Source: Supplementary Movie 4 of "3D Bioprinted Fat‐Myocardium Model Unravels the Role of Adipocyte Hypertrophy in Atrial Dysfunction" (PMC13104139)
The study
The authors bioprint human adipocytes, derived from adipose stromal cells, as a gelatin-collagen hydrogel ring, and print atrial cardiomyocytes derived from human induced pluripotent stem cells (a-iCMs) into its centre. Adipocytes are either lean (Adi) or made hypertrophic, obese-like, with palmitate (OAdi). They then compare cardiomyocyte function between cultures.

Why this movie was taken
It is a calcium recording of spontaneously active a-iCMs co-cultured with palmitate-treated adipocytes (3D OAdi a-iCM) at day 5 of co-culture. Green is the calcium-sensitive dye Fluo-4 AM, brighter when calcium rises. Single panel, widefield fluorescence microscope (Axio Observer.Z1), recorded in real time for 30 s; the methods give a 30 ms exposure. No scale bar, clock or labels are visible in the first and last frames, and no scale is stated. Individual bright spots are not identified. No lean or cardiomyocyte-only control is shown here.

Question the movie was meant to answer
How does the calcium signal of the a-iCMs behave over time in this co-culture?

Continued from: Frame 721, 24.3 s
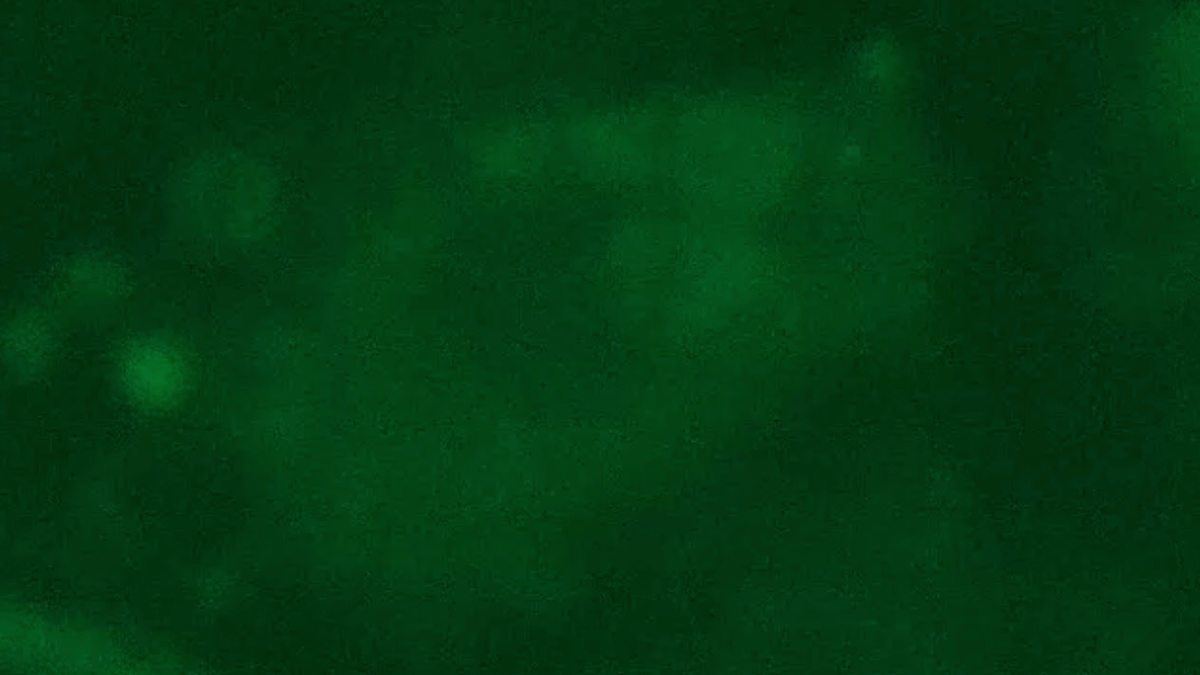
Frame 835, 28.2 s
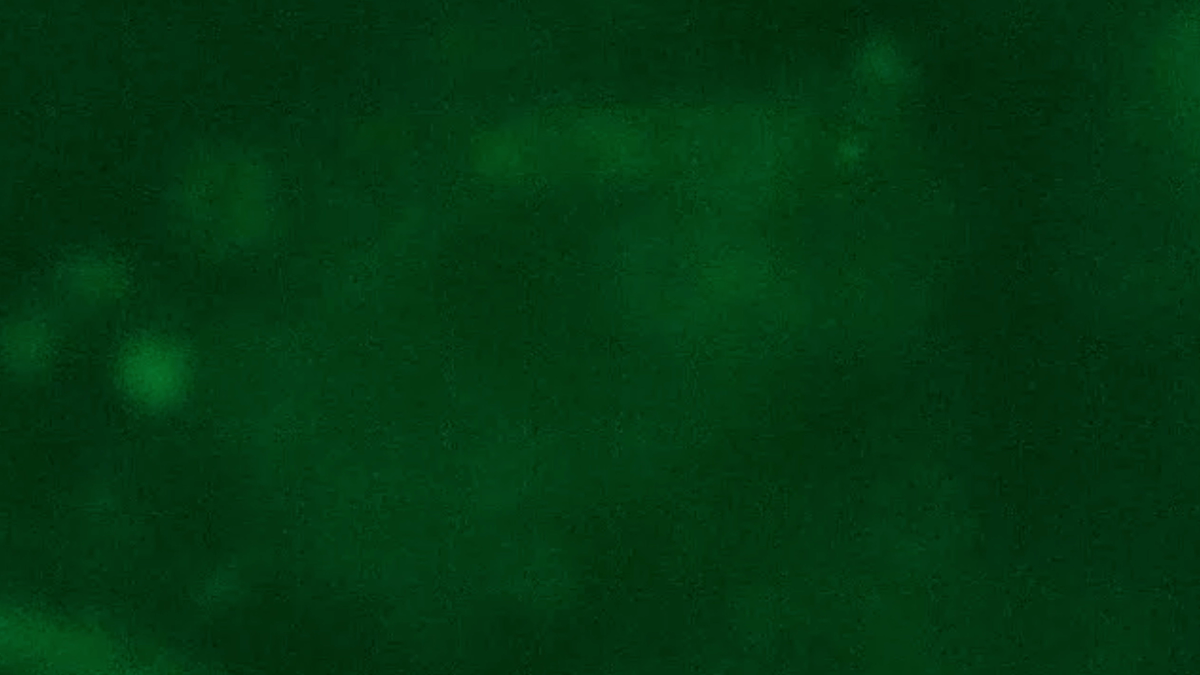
The cardiomyocyte aggregate completes its seventh calcium transient, rests, then fires an eighth and largely clears it. Fluo-4 signal is near rest in the interior by 25.0 s, with a slight residue in the inner cluster and upper margin until about 25.6 s. It stays low to 27.2 s, rises partway across the whole mass from about 27.4 s with the interior again ahead, peaks near 27.6 s, and has mostly fallen by 28.2 s.

The latest interval is about 3.7 s, or roughly 16 beats per minute, shorter than the 4.9 s before it. That breaks the lengthening trend I raised at 24.3 s and favours variable pacemaking or intermittent conduction over progressive slowing. Seven intervals average about 3.7 s.

At 28.2 s the inner cluster and upper margin still hold more than a third of their rise while the interior is almost at rest, so this regional difference persists. The lag is larger in the fall than in the rise, which favours slower removal or longer release over a delayed start alone. Resting signal has declined along with the rounded bodies and background, as bleaching would cause, with no visible calcium build-up.

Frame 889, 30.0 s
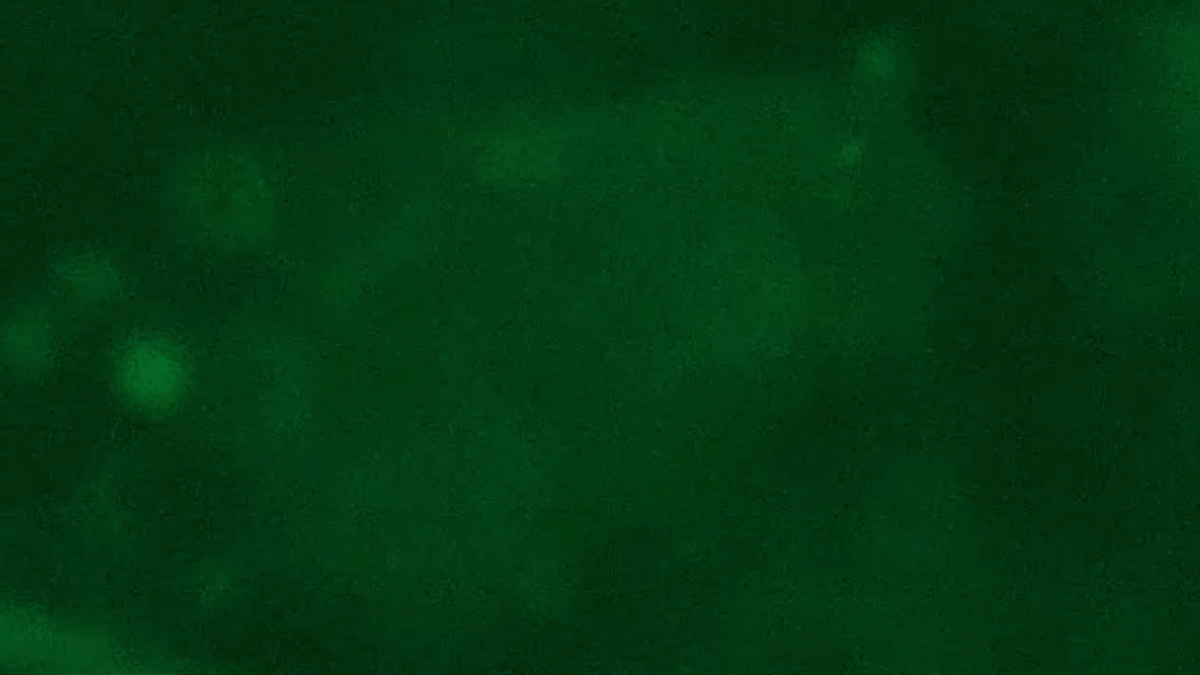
The cardiomyocyte aggregate finishes clearing its eighth calcium transient, rests, and begins a ninth as the recording ends. Residual Fluo-4 signal in the inner cluster and upper margin fades by about 28.8 to 29.1 s and stays low through 29.8 s. At 30.0 s a rise spans the aggregate, reaching roughly a third of a usual peak and strongest in the interior, while the rounded bodies do not brighten. It resembles the partial first steps of the first and third beats, so it is very probably an upstroke caught midway, but no later image confirms its peak.

This interval is about 2.6 s, shorter than most before it, which further weakens progressive slowing. Over 30 s, the aggregate fires eight complete transients at intervals of roughly 2.4 to 4.9 s. It responds as a unit and returns to rest each time, so beat initiation or delivery varies more visibly than calcium clearance. Whether the palmitate-treated adipocytes cause this irregularity cannot be judged without a control.

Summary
Atrial cardiomyocytes derived from iPSCs, co-cultured with palmitate-treated adipocytes, beat spontaneously as one aggregate. In cardiomyocytes generally, depolarisation opens L-type channels, triggering sarcoplasmic reticulum release; SERCA and sodium-calcium exchange then restore diastolic calcium. Gap junctions probably let this aggregate respond together, though the movie shows neither voltage nor junctions.

The aggregate rests at 0.0 s, then fires eight complete Fluo-4 transients, with upstrokes beginning near 1.2, 3.6, 8.5, 11.6, 15.2, 18.9, 23.8 and 27.4 s. A ninth is caught partway up at 30.0 s. The seven intervals are about 2.4, 4.9, 3.0, 3.7, 3.7, 4.9 and 3.7 s, averaging 3.7 s (16 per minute), with neither steady slowing nor lasting alternation. Rises take at most about 0.2–0.4 s. Calcium has half recovered about 0.4–0.6 s after the first rise in most of the aggregate and 0.5–0.75 s in its slowest cells, and is near rest everywhere by about 1.2–1.6 s. Peak size stays similar whether the rest before it was short or long. Resting signal falls by about a sixth over 30 s, but the rounded bodies and background fade alike, as bleaching would cause, so there is no sign of calcium building up.

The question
The calcium signal is spontaneous, repetitive and nearly synchronous across the aggregate, but irregular in timing: fast rises, slower falls, then diastolic pauses of varying length. The movie answers this clearly for this one field over 30 s. The irregularity rests on the upstroke times, especially 1.2, 3.6, 8.5, 18.9 and 23.8 s; the interval varies by about 24% around its mean. The 4.9 s pauses are twice the shortest interval, as a skipped beat would give, but the 3.0 and 3.7 s intervals are not multiples of it, so skipping alone is not enough.

It answers only partly how strong or fast the transients are, because intensities are uncalibrated and a new image comes only every 0.2 s. It cannot show that palmitate-treated adipocytes cause the irregularity. In the study's companion brightfield recordings, a cardiomyocyte-only, a lean and a palmitate co-culture all contract regularly, about every 0.65, 0.9 and 1.2 s, while another palmitate co-culture beats about every 2 s and misses one beat. Irregularity is thus seen only with palmitate-treated adipocytes in those few fields, but not in every one.

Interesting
First, beats may start from one place. A small interior site, midway between the inner cluster and the rounded bodies, brightens alone at 1.0 and 3.4 s, one image before the whole mass, and the interior leads in every rise caught midway. Confidence is high for those two beats, moderate for a fixed pacemaker. Faint lifts there at 5.9–6.1 and 21.5 s, within the two longest pauses, might be releases that failed to spread, but they barely exceed noise. Simultaneous voltage and calcium imaging at 100 images a second or more would show whether impulses start there and are blocked; ivabradine and electrical pacing would test pacemaker drive. In other work, secretome from the epicardial fat of patients with atrial fibrillation slowed conduction in rat myocytes without changing their spontaneous cycle length [PMC9558493], so failed spread deserves a test.

Second, the inner cluster and parts of the upper margin, which stand out as a few compact rounded patches as the signal fades, rise slightly later and recover later than the rest in every beat, as at 9.1 s. Because each is compared with its own peak, thickness alone does not explain it. Slower removal or longer release is likelier; confidence in the pattern is high, in the cause low. Confocal imaging with SERCA2a staining mapped onto the same cells would test it.

Third, the rounded bodies beside the aggregate never join a beat, and one has a dimmer centre, which could be a lipid droplet excluding dye. They could be adipocytes that have reached the cardiomyocyte zone, or dying cells. Confidence is low, because defocus can also create rings. Lipid, perilipin, troponin and viability stains would identify them.

